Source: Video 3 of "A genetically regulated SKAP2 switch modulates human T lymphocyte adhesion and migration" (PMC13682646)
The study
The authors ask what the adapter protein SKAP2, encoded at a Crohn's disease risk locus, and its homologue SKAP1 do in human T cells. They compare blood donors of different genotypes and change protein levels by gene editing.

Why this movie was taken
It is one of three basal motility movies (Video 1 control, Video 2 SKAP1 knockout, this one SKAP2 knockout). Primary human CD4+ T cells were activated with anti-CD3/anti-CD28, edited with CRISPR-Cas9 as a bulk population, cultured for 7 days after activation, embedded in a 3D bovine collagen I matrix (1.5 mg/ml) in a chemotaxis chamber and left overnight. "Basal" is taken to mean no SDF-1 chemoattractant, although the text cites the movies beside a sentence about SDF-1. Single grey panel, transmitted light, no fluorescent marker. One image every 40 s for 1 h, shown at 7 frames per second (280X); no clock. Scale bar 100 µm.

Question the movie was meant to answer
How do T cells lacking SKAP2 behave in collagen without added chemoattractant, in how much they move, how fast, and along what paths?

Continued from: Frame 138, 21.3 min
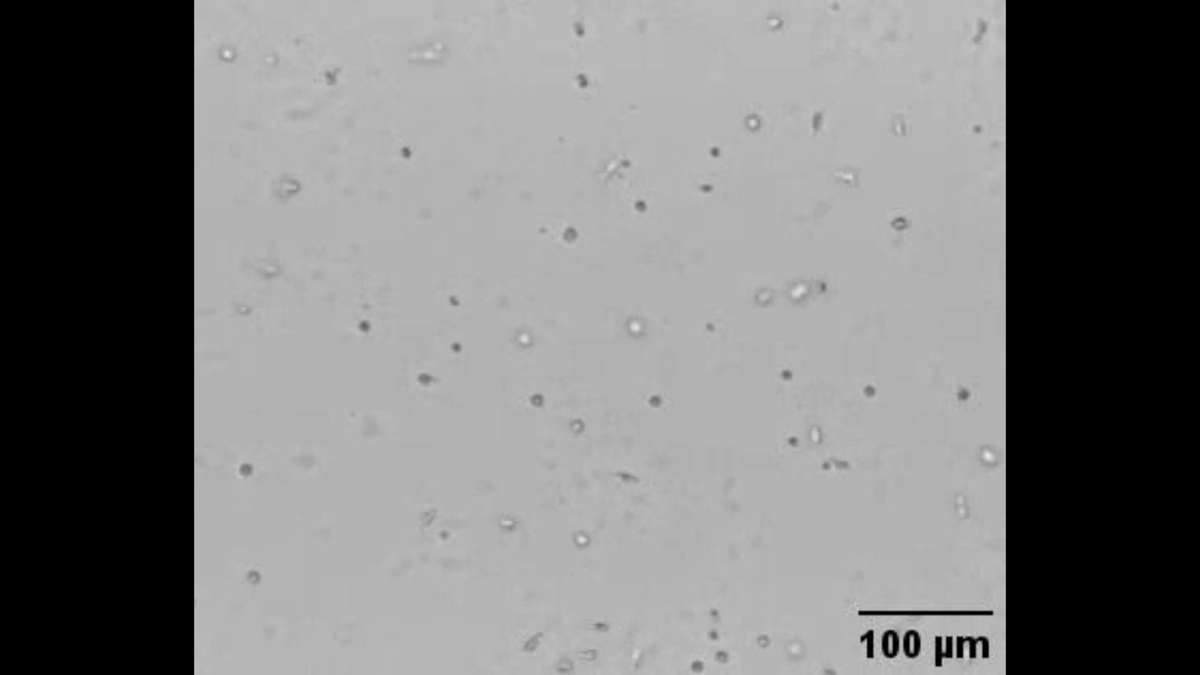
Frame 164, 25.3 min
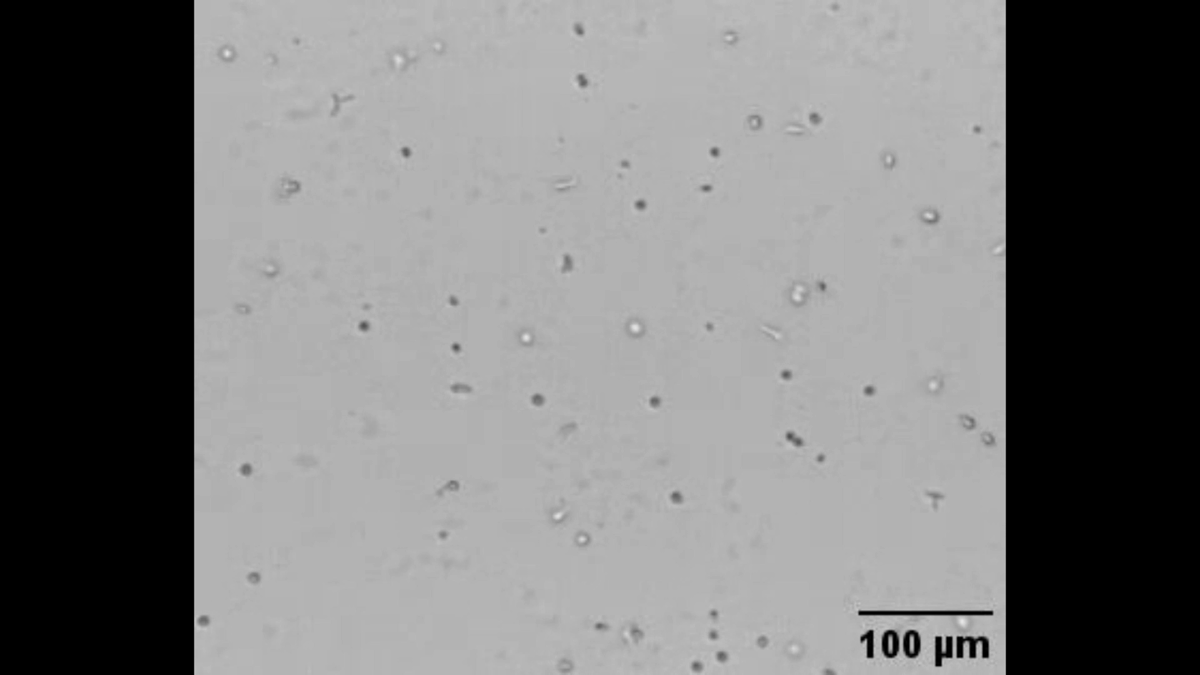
The crawling T cells combine persistence with branching and reorientation, and lacking a gradient they keep exploring. In the close-up, an elongated cell travels about 75 µm at roughly 18 µm/min along a curving path and ends T-shaped; an upper-left cell waits about two minutes, then moves off and opens into a Y. These forks look like competing actin-rich fronts, probably entering different pores. Left of centre, the dark cell that put out a process after 21 min at rest follows through, elongating and moving about 27 µm, so long rest need not mean a dead cell.

The large bright cell right of centre has become two adjoining, roughly equal bodies: its bright core narrows at 21–22 min and is double by about 22.7 min. The nearest bright neighbour stays separate and crawls away, so it did not supply the second body. Cell division is the likeliest reading, although two stacked cells rolling apart would look similar. The other waisted cell, near the right edge, simply becomes compact and covers about 50 µm, which favours deformation there.

Encounters are not all brief: one crawler lingers beside a newly rounded cell for about 80 s before leaving, and another still abuts its neighbour, so stable contact cannot be excluded there. Many compact cells remain still.

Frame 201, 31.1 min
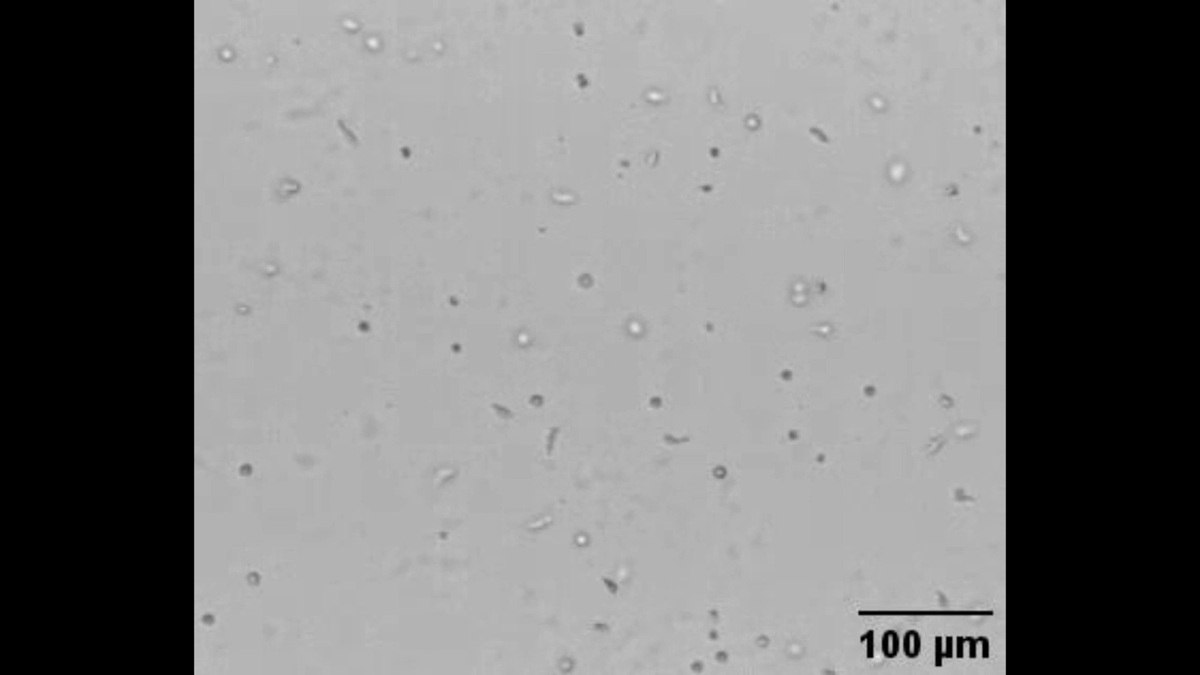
The T cells keep alternating rest and crawling, and branching now looks like indecision that ends when one front wins. The upper-left Y-shaped cell holds its fork for about four minutes with almost no net progress, then becomes a single rod and shifts about 13 µm within a minute. In the close-up, a cell that repeatedly compacts and forks averages only about 7 µm/min. Probably competing actin-rich protrusions pull against each other until all but one retract.

One member of the abutting dark pair leaves its stationary partner and crawls about 85 µm along a nearly straight path at some 15 µm/min, so that contact was not lasting. A round cell below rests for about two minutes, elongates, travels roughly 37 µm and rounds up again; two other resting cells also start moving. On the right, two cells overlap briefly and separate.

The two bright bodies that replaced one stay side by side, each rounded and neither crawling, as probable daughter cells might shortly after division.

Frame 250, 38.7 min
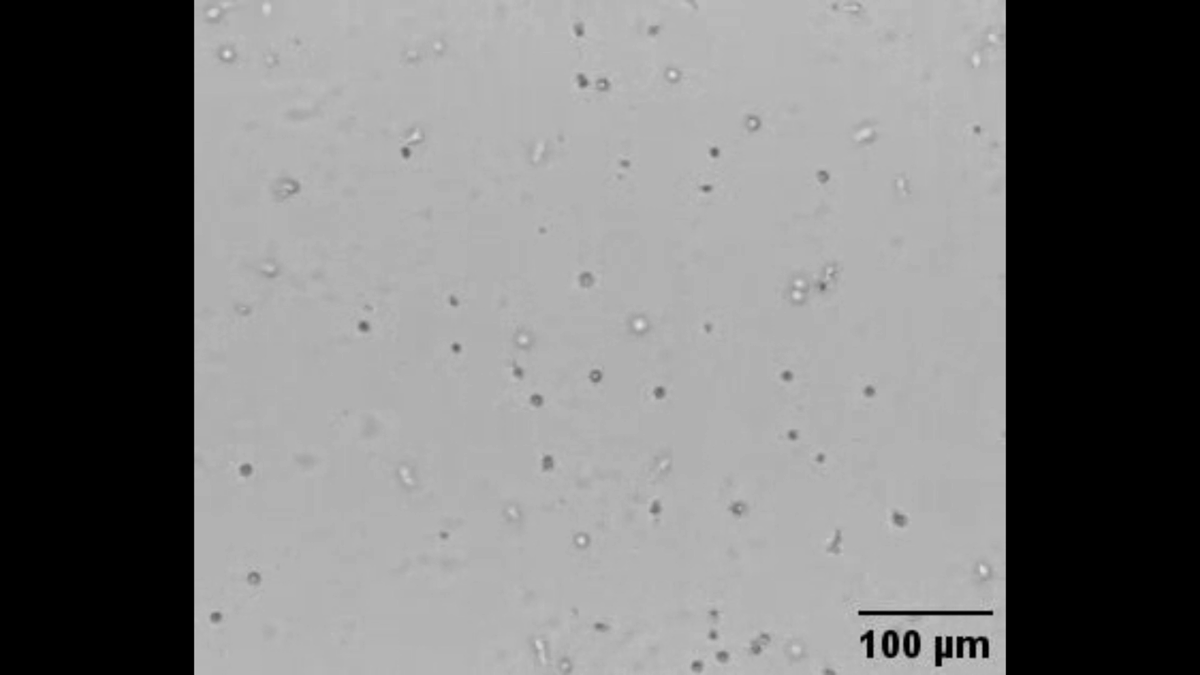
The motile T cells are still cycling between rest and crawling, and forking slows a cell without always stopping it. In the close-up, a cell rounds up, spreads into a three-pronged shape and advances only about 9 µm in 80 s while forked, then narrows and gains about 16 µm in the next 80 s. One actin-rich front has probably outcompeted the others. A round cell there rests for over two minutes, elongates, moves roughly 25 µm and rounds up again.

Encounters last longer than before. Two crawlers converge, run closely together for a minute or two, then part by about 50 µm, one branching. The former Y-shaped cell overlaps a small round cell for about three minutes, changing shape over it, and emerges on the far side without displacing it. Another crawler reaches the dark cell beside the bright two-bodied pair and stays against it for about four minutes. These could be brief adhesions or a crawler held at a tight pore at another depth.

The four compact cells remain still. SKAP2 editing has not stopped repeated polarisation here; its effect on speed or pausing needs the control.

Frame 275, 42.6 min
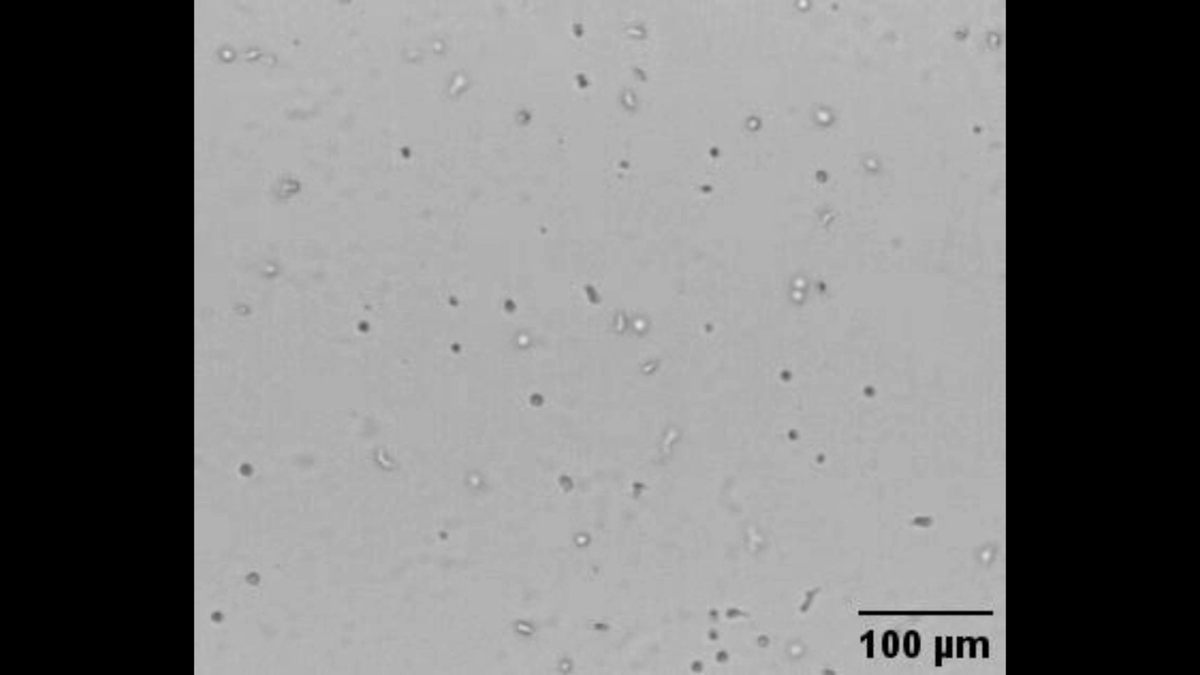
Resting T cells are being recruited back into crawling, and immobility lasting tens of minutes does not mean a cell is dead or unable to move. A round cell just above the close-up, at rest for some 13 min, elongates and shifts about 11 µm in one 40 s step. In the close-up, a dark cell that crawled early and then rested for over 20 min edges off while still round, then elongates and moves roughly 20 µm. One at lower right also waits, becomes a rod and moves off. A ring-shaped cell elongates and then climbs at a steady 17 µm/min or so. Shape mostly changes with or before travel, probably as an actin-rich front and contractile rear form, but the dark cell's first few micrometres show this is not a strict order.

Other cells complete the cycle: one passes a bright round neighbour, covers about 50 µm and rounds up. Near the centre, a crawler stalls, then leaves nearly at right angles, probably after repolarising.

The crawler stalled against the dark cell beside the bright two-bodied pair has now left it by about 50 µm, so that contact was not lasting. At the top, neighbouring cells head in opposing directions, which argues against a shared cue.

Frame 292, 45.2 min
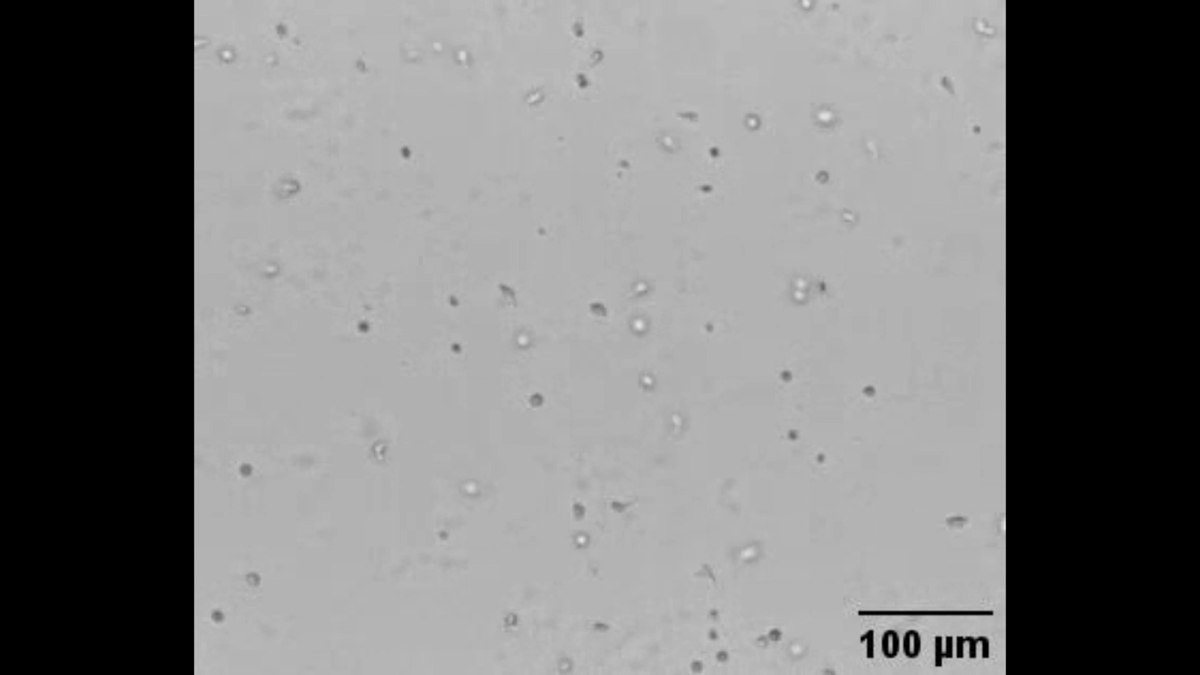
The SKAP2-edited T cells still alternate rest and crawling, and a fork resolves particularly clearly. In the close-up, a cell holding three prongs gains only about 6 µm in its first 100 s. It then becomes a rod and travels roughly 13 µm in under a minute, its body leading and a thin process trailing. One actin-rich front has probably won, with myosin II drawing in the rear. Nearby, an oval cell rounds up after about 10 µm.

Two resting cells, at upper centre and left of centre, stay put for about 100 s, then elongate and shift roughly 9–15 µm. At lower right, a crawler brushes a stationary neighbour, leaves it at about 14 µm/min and ends forked; another rounds up beside a resting cell, too recently to call a stable contact.

Near the top, two cells about 20 µm apart travel 43–49 µm almost in parallel, while a third leaves across their path. This could be chance or locally aligned collagen; headings elsewhere remain scattered.

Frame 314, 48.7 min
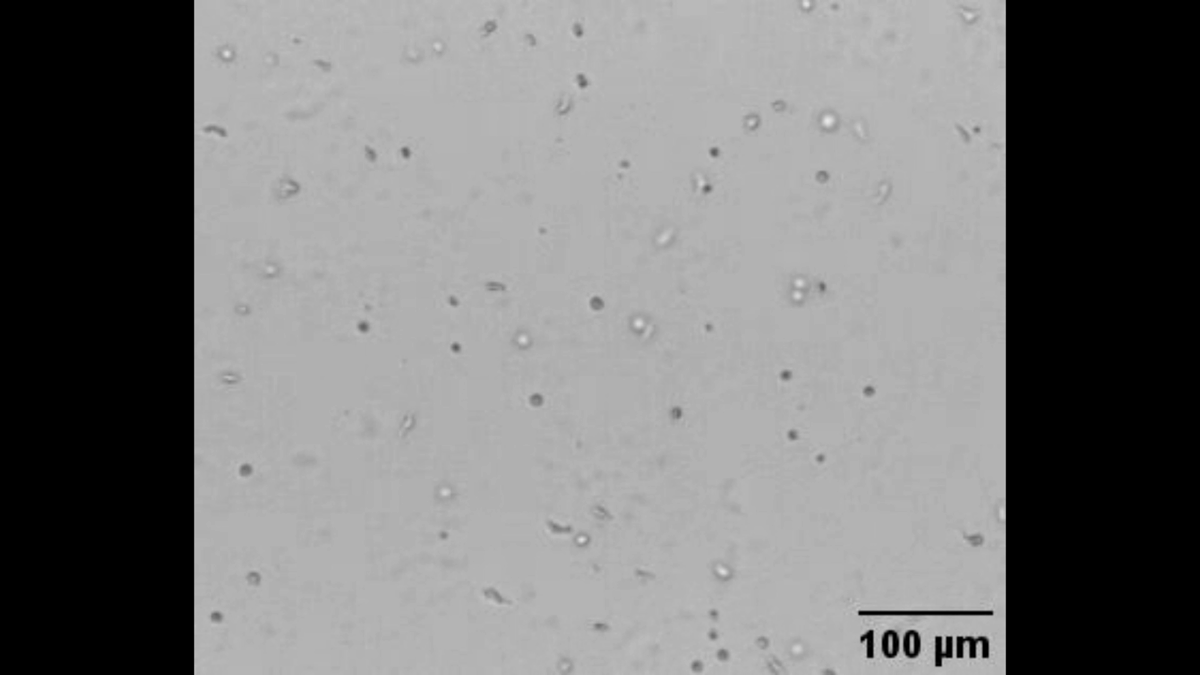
The SKAP2-edited T cells keep trading rest for crawling, and forks keep resolving into single fronts. In the close-up, the cell that ended forked narrows into a rod and covers about 47 µm, near 13 µm/min. An irregular cell above a bright round neighbour changes shape for about two minutes almost in place, then becomes a rod and gains roughly 15 µm. Probably one actin-rich protrusion won before myosin-driven rear contraction became productive.

Polarity is also lost and rebuilt: a cell beside it rounds up for about a minute, re-elongates and moves off on a new heading, while two others there compact and stop. Another waits about a minute, then climbs near 15 µm/min until it abuts or overlaps a stationary round cell.

Outside, a crawler passes across a resting cell without displacing it, covering about 68 µm at roughly 19 µm/min, so fast, persistent runs still occur. The four compact cells remain still, and headings stay scattered.

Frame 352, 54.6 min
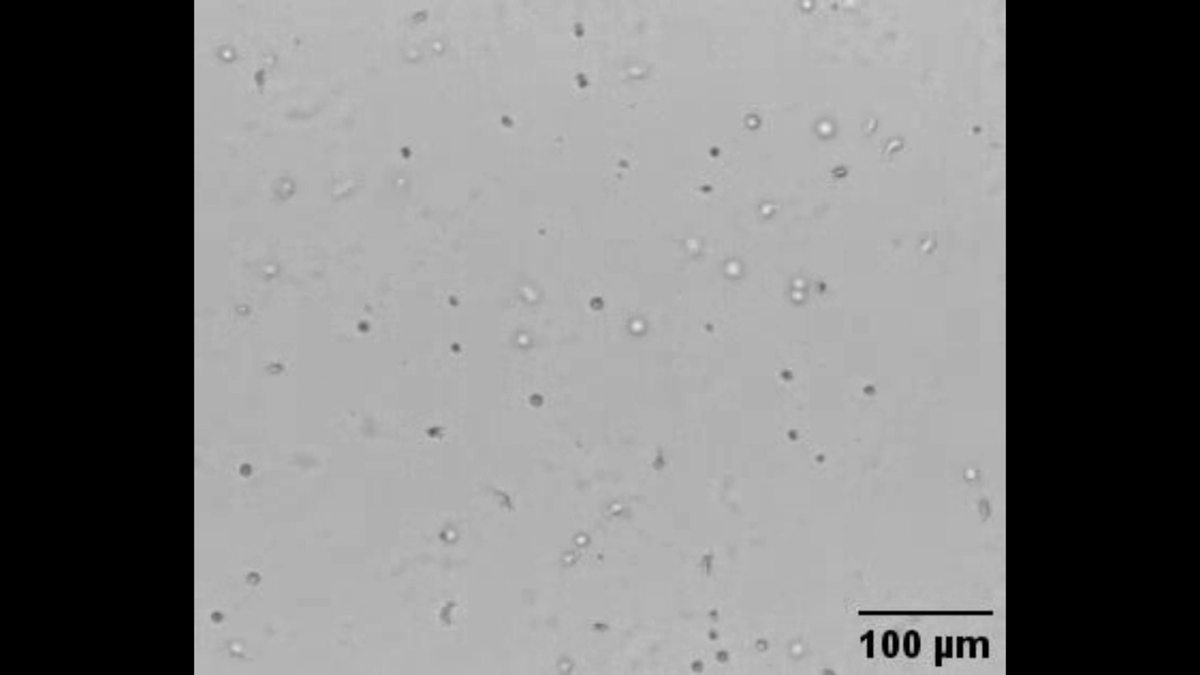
The SKAP2-edited T cells are still entering and leaving the crawling state, and even long-resting cells can be recruited. In the close-up, a dark round cell stays put for about two minutes, becomes pointed, then stretches and travels roughly 30 µm. At upper right, another that has rested since about 35 min, some 18 min, changes shape and moves about 13 µm. As before, polarity probably builds before traction becomes productive.

Contacts again break. The crawler overlapping a bright round cell leaves it and ends about 70 µm away. Above it, two crawlers converge, stay close for a minute or two, then part by about 50 µm. A cell shortened beside another bright round cell waits about three minutes, lengthens and leaves near 15 µm/min; a different crawler then compacts beside that same cell.

Shape change without much travel persists: one irregular cell remodels for five minutes yet gains only about 12 µm, perhaps from competing protrusions or tight pores. Headings stay scattered, and many compact cells never move.

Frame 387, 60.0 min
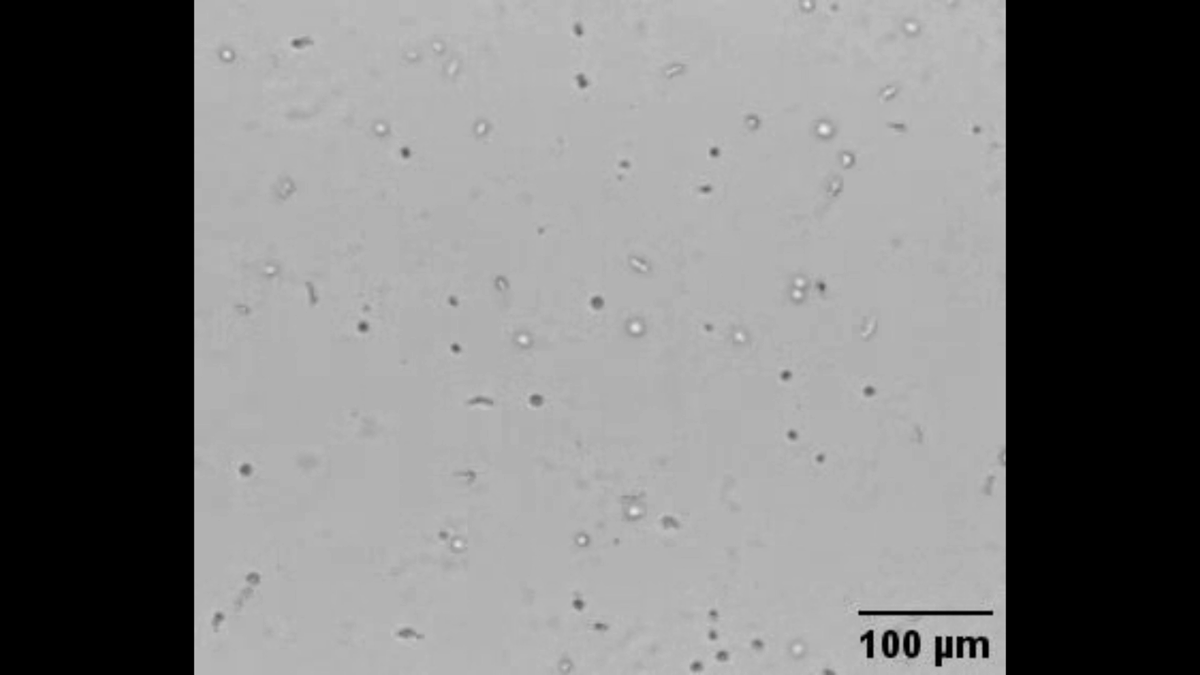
The SKAP2-edited T cells are still polarising, crawling and breaking contacts as the movie ends. In the close-up, a lobed cell stays almost in place for about two minutes, then elongates, forks and advances roughly 40 µm, probably as one actin-rich front takes over. Another stretches to nearly 40 µm toward a bright cell, then shortens on that side, as if myosin II finally pulled up a lagging rear.

The crawler compacted beside a bright round cell leaves it by about 45 µm. Above, two bright cells converge, briefly overlap and end about 90 µm apart. A crawler at right covers about 75 µm, near 14 µm/min.

Over the hour, clear runs mostly reach about 15 µm/min, interrupted by pauses and turns, with scattered headings, while many compact cells never move. Those are selected runs, not the population mean. Editing has not abolished polarity or amoeboid motility here, though unedited cells may contribute; any change in speed, pausing or motile fraction needs the control.

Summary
Activated CD4+ T cells, bulk-edited to remove SKAP2, explore collagen by stop-and-go amoeboid crawling. A round cell elongates, moves and often rounds up again, probably through actin-driven protrusion and myosin II contraction of the rear. Shape change often precedes travel (9.9, 16.6, 20.7 min), so polarity probably forms before traction becomes productive. Rests lasted from about a minute to more than 20 min before crawling resumed (20.7, 25.3, 42.6, 54.6 min).

Cells often slowed when forked and sped up once a single front remained; the upper-left Y-shaped cell held its fork for about four minutes before becoming a rod (31.1 min). Some left pauses on new headings (20.7, 48.7 min). Followed encounters ended, after seconds to about four minutes, usually without displacing the resting cell. The share of cells moving stayed near a fifth in every ten-minute block, so motility did not decline. Roughly half of the cells present at the start keep almost the same positions throughout.

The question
Without added chemoattractant, roughly half of the SKAP2-edited cells move at some time and about a fifth are moving in any 40 s step. Moving cells have a median step speed near 11 µm/min, with nine steps in ten below about 20; clear runs are mostly near 15. Including stationary cells, the mean is only about 3 µm/min. Paths combine fairly straight or curved runs, up to about 85 µm (31.1 min), with sharp turns after pauses; the average displacement of movers is close to zero, so there is no shared direction. This resembles earlier work on human CD4+ T cells in collagen: 20–50% migrating, averaging about 7 µm/min with peaks near 20, in no preferred direction [PMC2276041].

Measured in the same way, the control (Video 1) has about 11% of cell-steps moving and the SKAP1 knockout (Video 2) about 8%, against 21% here; movers' mean step speeds are similar (about 10, 11 and 12 µm/min). In these fields, then, losing SKAP2 does not reduce basal motility: more cells move than in the control, at much the same speed. This is one field per condition, with different focus and unknown donor, viability and editing efficiency, so it does not show that SKAP2 loss causes the difference. Replicate donors and full tracking would be needed.

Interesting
1. Stationary cells are not one class. Some restarted after 16–23 min at rest, and one crawler stopped at about 18 min and stayed put to the end. Others, never seen to move, could be dead, trapped or quiescent. I am confident of the positions, not the reasons. Viability dye, longer imaging and SKAP2 staining of tracked cells would test this.

2. Forked cells often slow until one front remains, suggesting that competing protrusions limit net speed. The pattern recurs (31.1, 38.7, 45.2 min), but the mechanism is a guess. Imaging F-actin, myosin II and collagen fibres together, in control and knockout cells at different collagen densities, would test it and any role for SKAP2.

3. A stationary bright cell right of centre probably divided. It is single and round until about 19 min, stretches at 20–21 min, and is two adjoining, similar bodies by about 22.7 min, which stay together to 60 min. The nearby round cell never joined it and crawled away. My confidence is moderate, since two stacked cells rolling apart could look alike; a chromatin label would decide.

